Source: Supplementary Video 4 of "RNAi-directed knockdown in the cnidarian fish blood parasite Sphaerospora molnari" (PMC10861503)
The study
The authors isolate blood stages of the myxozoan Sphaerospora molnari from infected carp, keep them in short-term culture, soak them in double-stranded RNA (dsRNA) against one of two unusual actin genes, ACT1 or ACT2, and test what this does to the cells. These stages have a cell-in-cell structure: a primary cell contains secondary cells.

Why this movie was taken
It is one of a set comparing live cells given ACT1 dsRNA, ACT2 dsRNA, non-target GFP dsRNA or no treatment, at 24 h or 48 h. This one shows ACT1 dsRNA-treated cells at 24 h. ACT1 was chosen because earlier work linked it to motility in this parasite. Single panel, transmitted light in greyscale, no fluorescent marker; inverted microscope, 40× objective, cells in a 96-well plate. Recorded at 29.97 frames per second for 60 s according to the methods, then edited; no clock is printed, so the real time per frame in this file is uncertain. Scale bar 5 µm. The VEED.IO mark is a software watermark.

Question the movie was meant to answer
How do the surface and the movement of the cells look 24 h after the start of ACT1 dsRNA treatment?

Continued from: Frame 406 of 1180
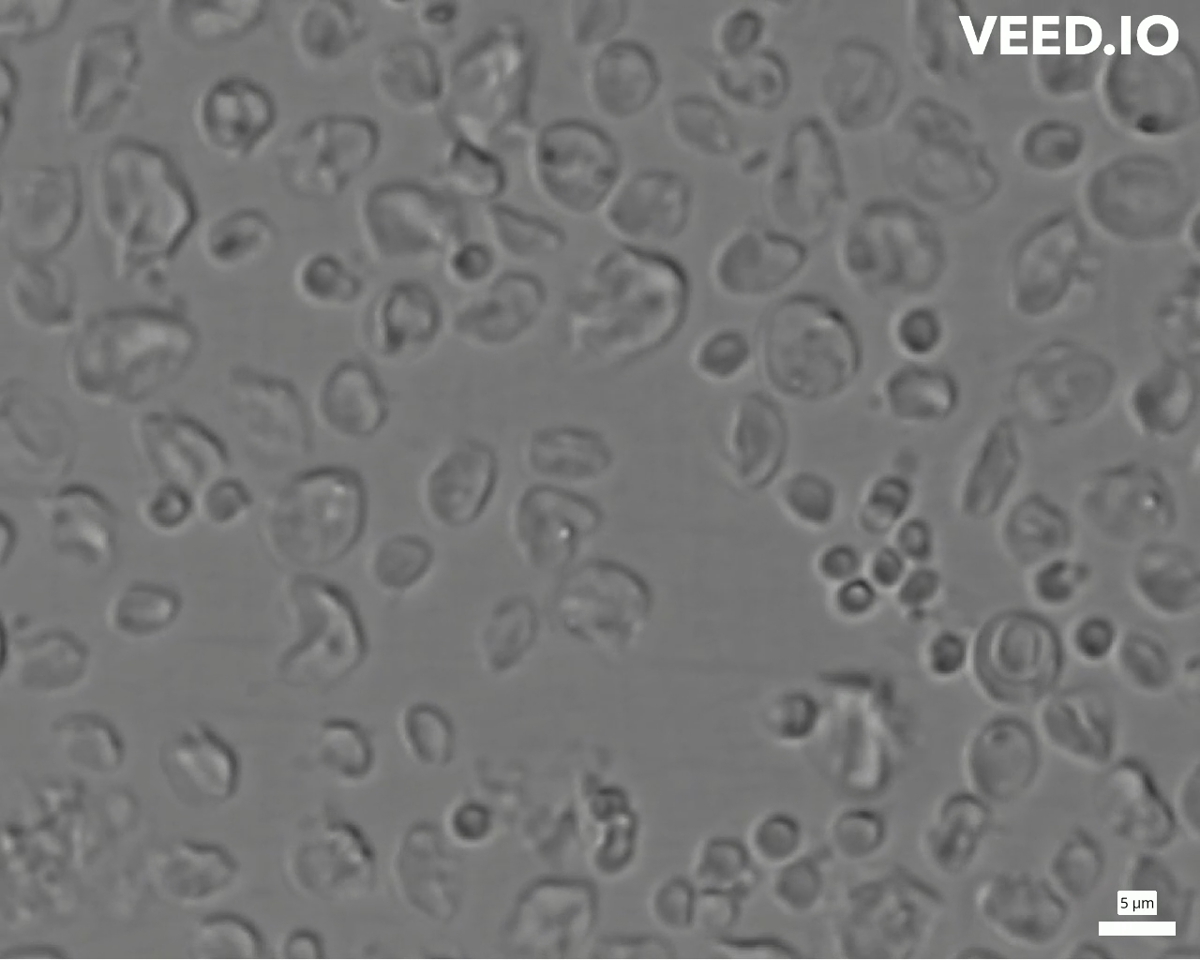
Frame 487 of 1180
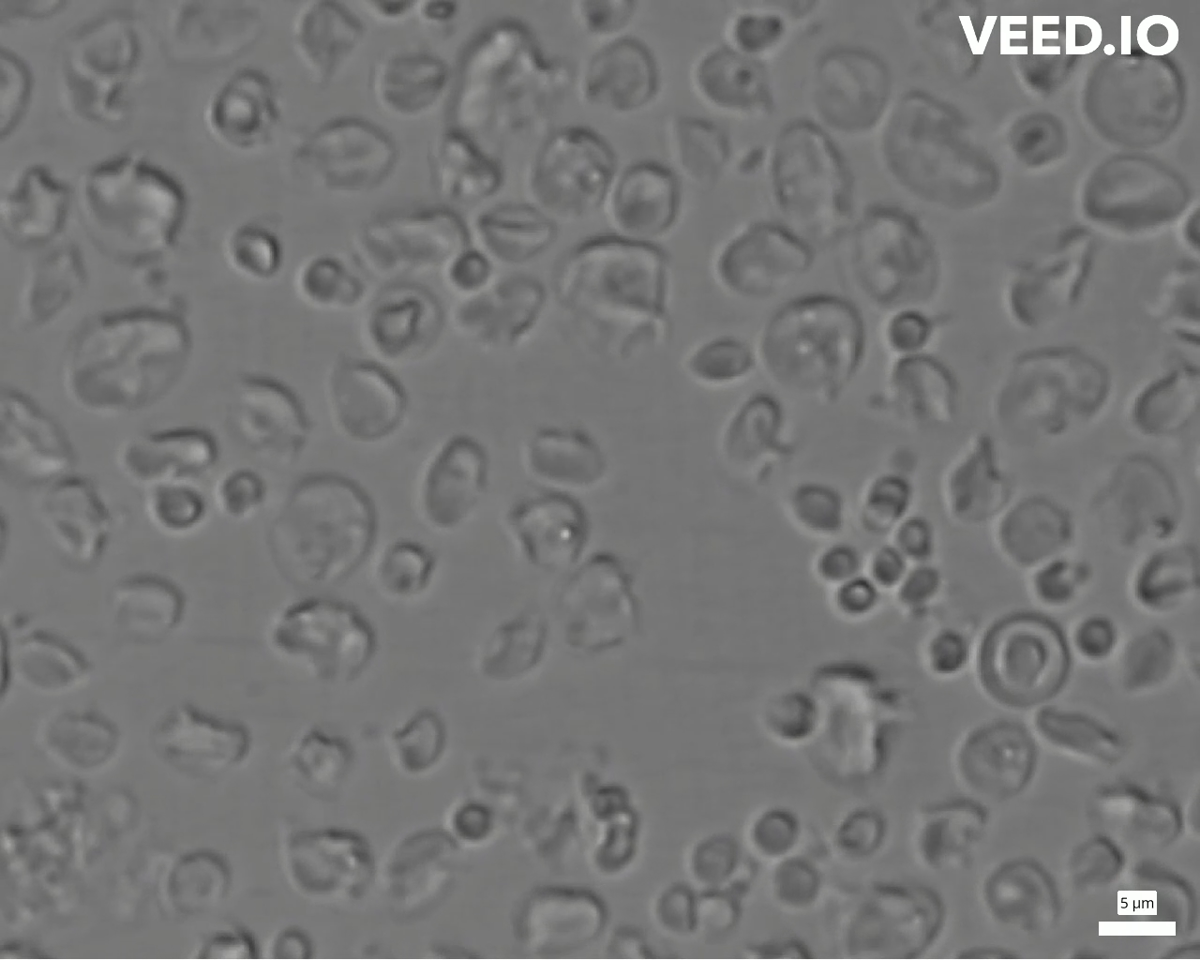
The blood stages can reopen even deep folds, so a strongly bent cell is not a collapsed or dying one. The crescent-shaped cell fills its hollow to become an oval, turns angular, and ends bean-shaped and lobed. Local cortical contraction that later relaxes would explain this, although some of the change could be the cell rolling.

Protrusion also restarts on rounded surfaces. A large pointed cell first rounds up, then roughens its edge and raises sharp points with notches between them, probably through renewed actin assembly. Meanwhile a large domed cell below it stays broad and smooth-edged, keeping one blunt corner.

In the large cell-in-cell stage, the inner body narrows to a bar, widens, narrows again and finishes as a ring concentric with an almost unchanged outline, while a small feature briefly appears at the rim. That fits either a flattened or deformable secondary cell turning inside a quiet primary cell, or the whole round cell tumbling. In the smaller stage the inner feature becomes star-like, and an infolded surface remains possible. The compact cluster is still inert, with no sign that activity is fading under ACT1 dsRNA.

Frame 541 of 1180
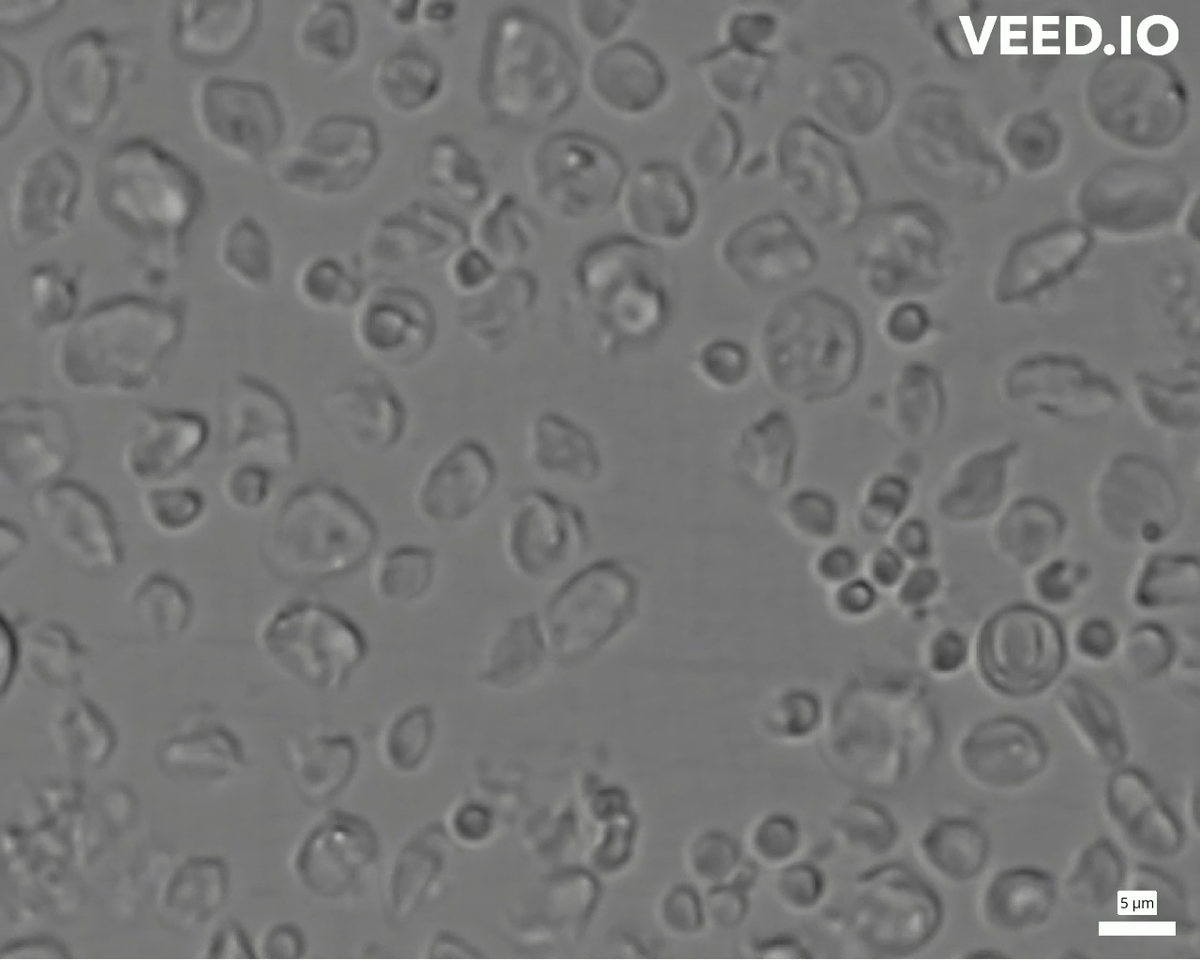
The blood stages can also concentrate protrusion into one slender process while the rest of the surface rounds up. The large cell that had just raised notched points extends a thin tail from its lower side within a few frames, and rounds up with the tail already out. The tail changes in length and angle but persists for about 50 frames to the end, outlasting many of the shape changes around it. Folds on these cells are known to retract within 0.5–1 s (PMC5159882); at the capture rate this tail has lasted about 1.7 s. Locally bundled actin could support it. A membrane tether caught on the small particle near its tip is also possible, though the tail first pointed to one side of that particle.

Other cells turn over their surface differently: a ragged cell becomes a smooth spindle, the tall fringed cell broadens into a rounded disc, and a small oval draws out a point before rounding.

In the smaller cell-in-cell stage, the inner feature passes from an angular outline through a curved fold to a rounded body, favouring a deformable or turning secondary cell without excluding an infolding. Protrusion persists under ACT1 dsRNA, and the compact cluster stays inert.

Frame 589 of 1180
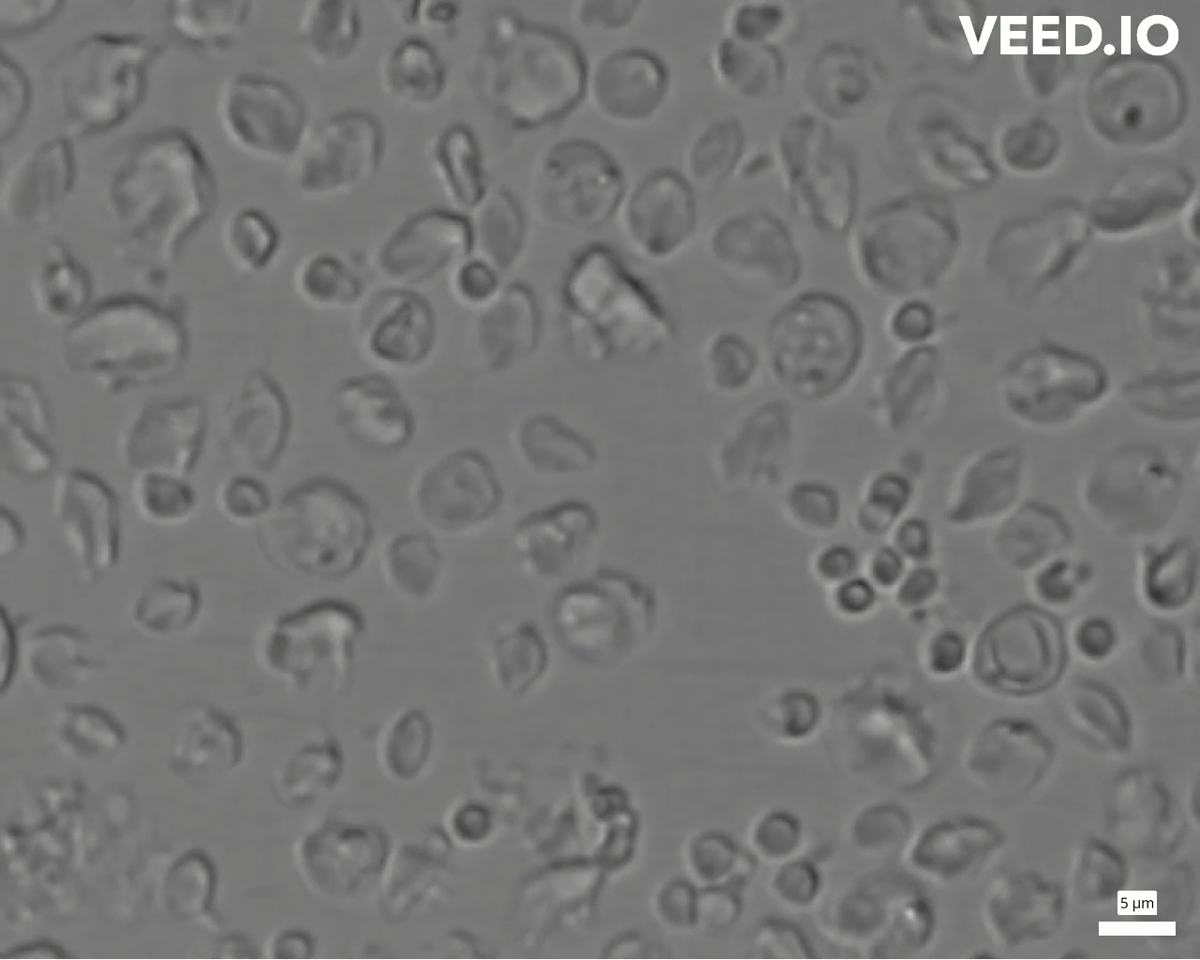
The blood stages can absorb a slender process back into the body, so the tail on the large cell was part of its changing surface. The tail swings and thins while short spikes come and go on the cell body, then the whole cell lengthens and the tail broadens into a tapering, comma-shaped end. The nearby particle stays put and the tail does not keep pointing at it, which weakens my suggestion of a tether there. Actin-supported extension followed by flow of cortex and cytoplasm into its base is probable. A pear-shaped cell beside the compact cluster likewise loses its drawn-out tip and ends pointed at the opposite side.

In the smaller cell-in-cell stage, the inner feature goes from ring to bar within a round outline, then becomes triangular as the outline narrows, as a turning or folding secondary cell might. The larger stage's outline now also gains a slight corner, so its primary cell is not wholly quiet. Remodelling continues under ACT1 dsRNA, with little net travel.

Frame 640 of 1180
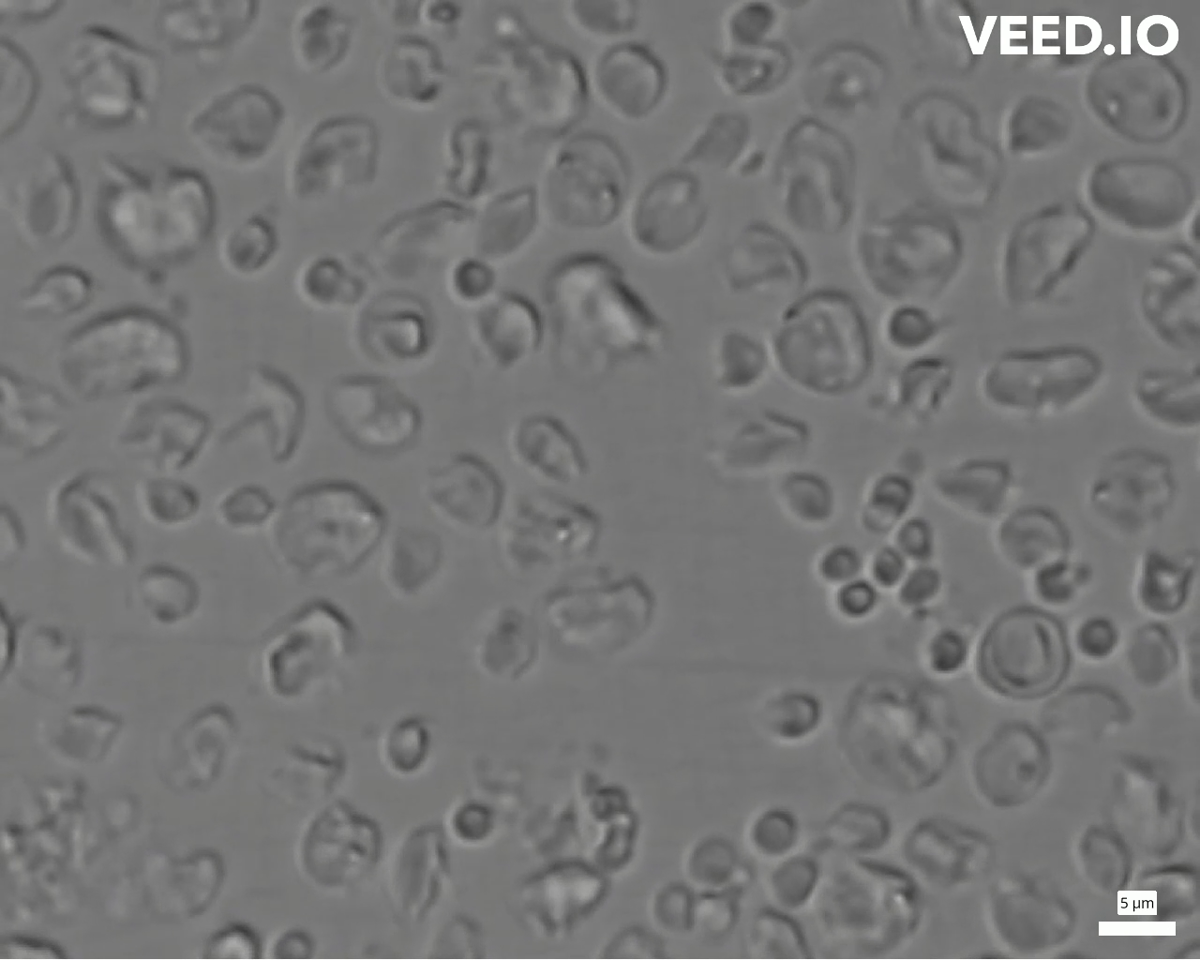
The blood stages can squeeze in the middle or fold almost flat, which points to local contraction of the cortex as well as protrusion. The slender cell in the upper group pinches into a dumbbell, then loses its waist and becomes wavy, so this was a passing constriction and not a division. A spindle-shaped cell nearby draws out a point, hollows on one side and ends as a thin, sharply bent V; bending of a flattened body is probable, although tilting could exaggerate it.

The large comma-shaped cell finishes absorbing its tail early and rounds up, but only briefly. It soon raises a short spike on the same lower side and withdraws it, then over about a dozen frames cuts a notch and raises a spike on the opposite side, ending two-lobed. Protrusion therefore recurs near the old site before moving to a new one.

In the smaller cell-in-cell stage, creased inner contours resolve into a distinct, off-centre rounded body, favouring a secondary cell over a surface fold. The larger stage's inner body rounds from blocky to ring-like. Folding remains vigorous under ACT1 dsRNA, while the compact cluster stays still.

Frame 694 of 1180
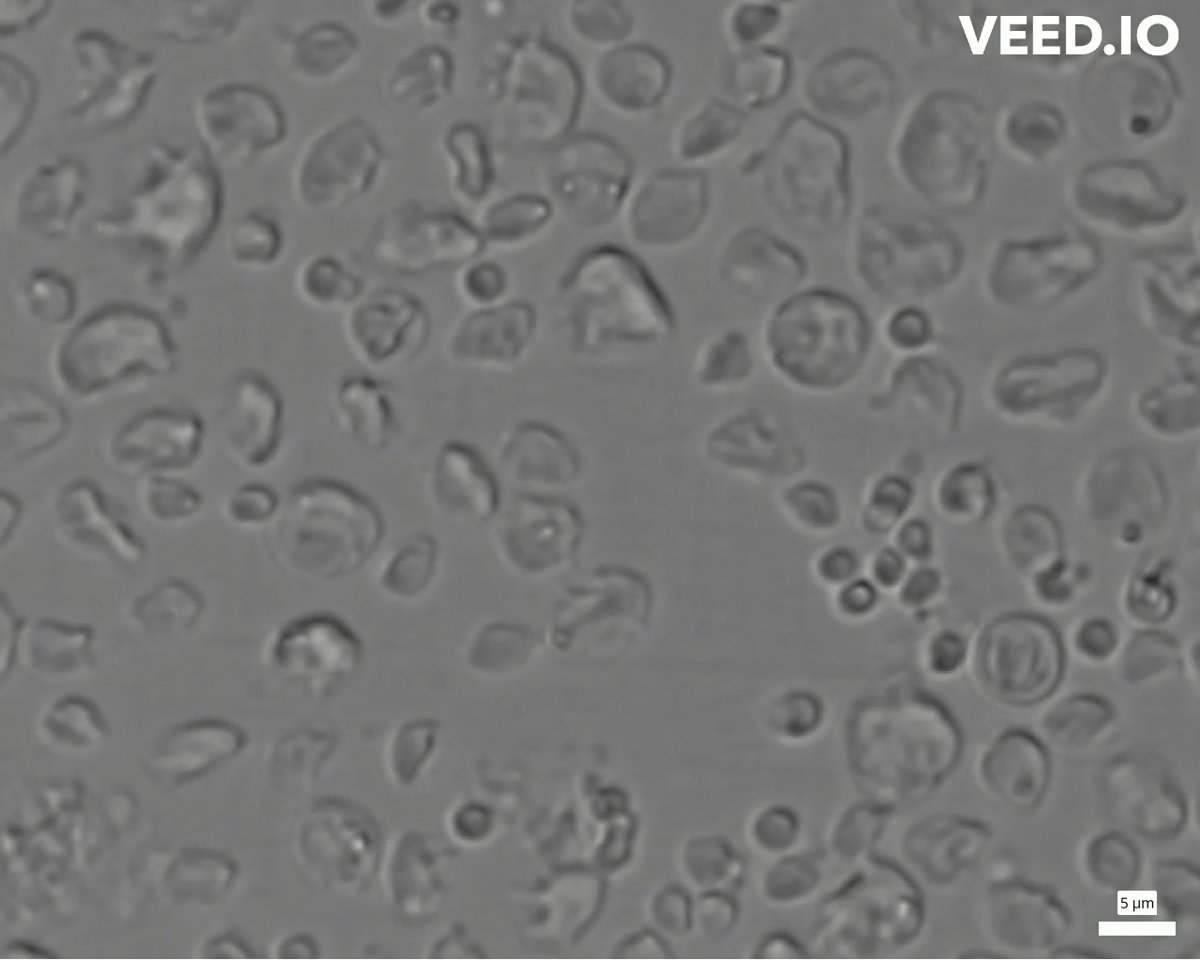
The blood stages recover from extreme bending and constriction within this interval, so both look like reversible working shapes of the cortex. The thin V-shaped cell quickly fills its hollow to become a compact oval, then turns angular and ends as a shallow crescent. The slender cell in the upper group widens, then pinches at the waist again without dividing, probably through renewed local contraction.

The large two-lobed cell loses its cleft and becomes ragged, then raises spikes along one side, with new actin-based protrusion the likely cause. By contrast, the oval beside the former V becomes a much smaller, creased profile. A cell cannot easily lose that much volume so fast, so it has probably folded or turned edge-on.

Whole-cell turning also has a marker: in a large rounded cell near the compact cluster, a single granule travels about a quarter of the way round the margin, from one flank to the base. The cell is probably rotating, though flow inside the primary cell could carry the granule too.

In the smaller cell-in-cell stage, the inner body goes from blocky to crescent, then to a creased triangle under a mostly round outline; my preference for a secondary cell over a surface fold was too firm. The compact cluster stays still, and vigorous remodelling persists under ACT1 dsRNA.

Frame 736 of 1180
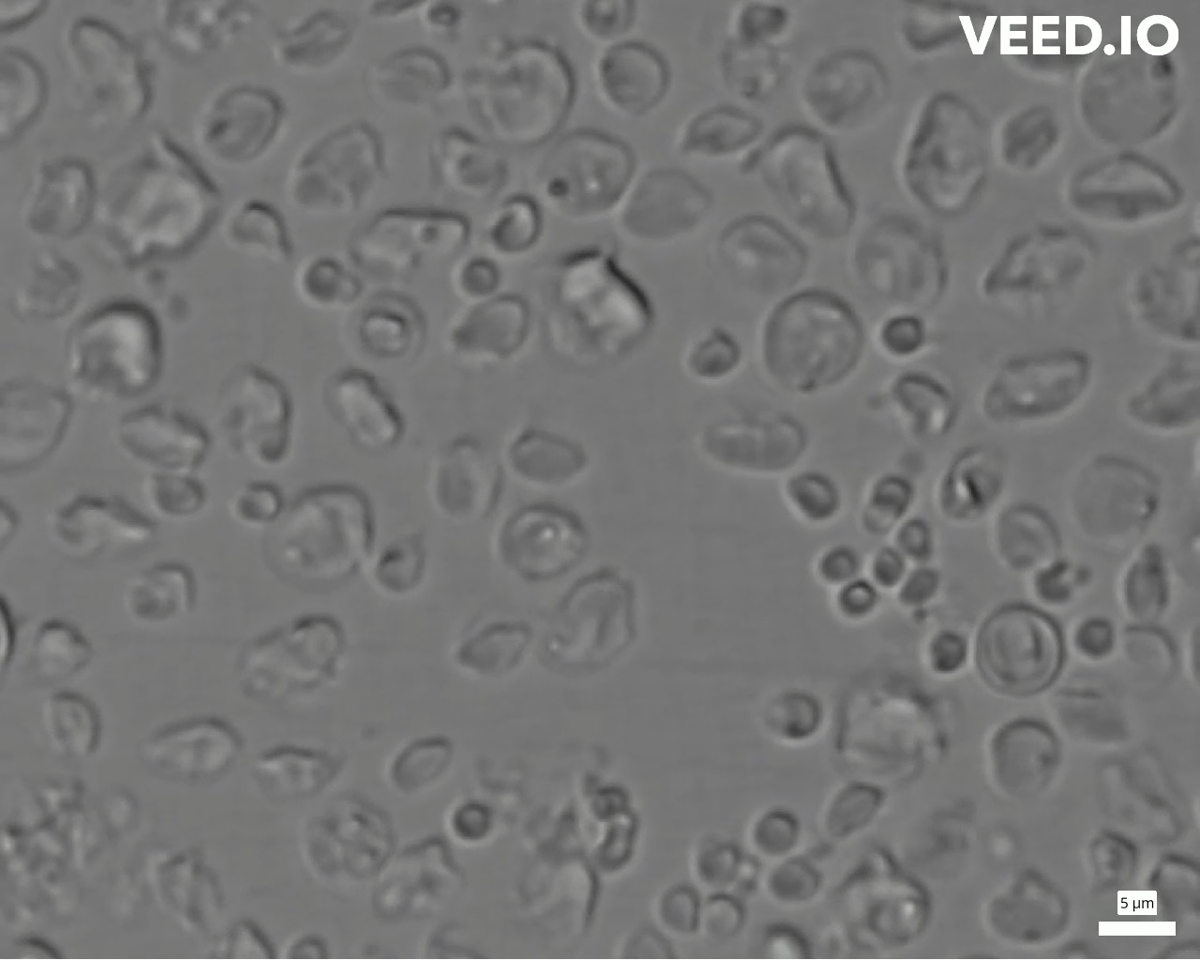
The blood stages open out again after folding, so the shrunken, creased profile seen earlier was not lost volume. Within about ten frames that small cell is a short rod; it then broadens into a D-shaped oval and narrows to a smooth rod again. Such alternation is what a flattened body shows when it turns edge-on and face-on. The slender cell in the upper group stays pinched for most of the interval, then quickly opens into a broad, angular form without dividing; release of a contracted cortical band is probable. The granule in the large rounded cell near the cluster moves on round the margin, from the base to the opposite flank, consistent with continued rotation.

Small cells use the same repertoire: one of about 3–4 µm flattens on one side, draws out a short tail, then partly shortens it into an arched, pointed form. Nearby, an elongated cell that tapered against its neighbour pulls back and ends blunt but still elongated, so that contact was brief. The large spiked cell becomes more compact, then raises a new peak.

In the smaller cell-in-cell stage, the creased triangle resolves into a compact ring inside a steady round outline, again favouring a secondary cell without proving it. The compact cluster stays inert, and remodelling under ACT1 dsRNA shows no clear slowing.

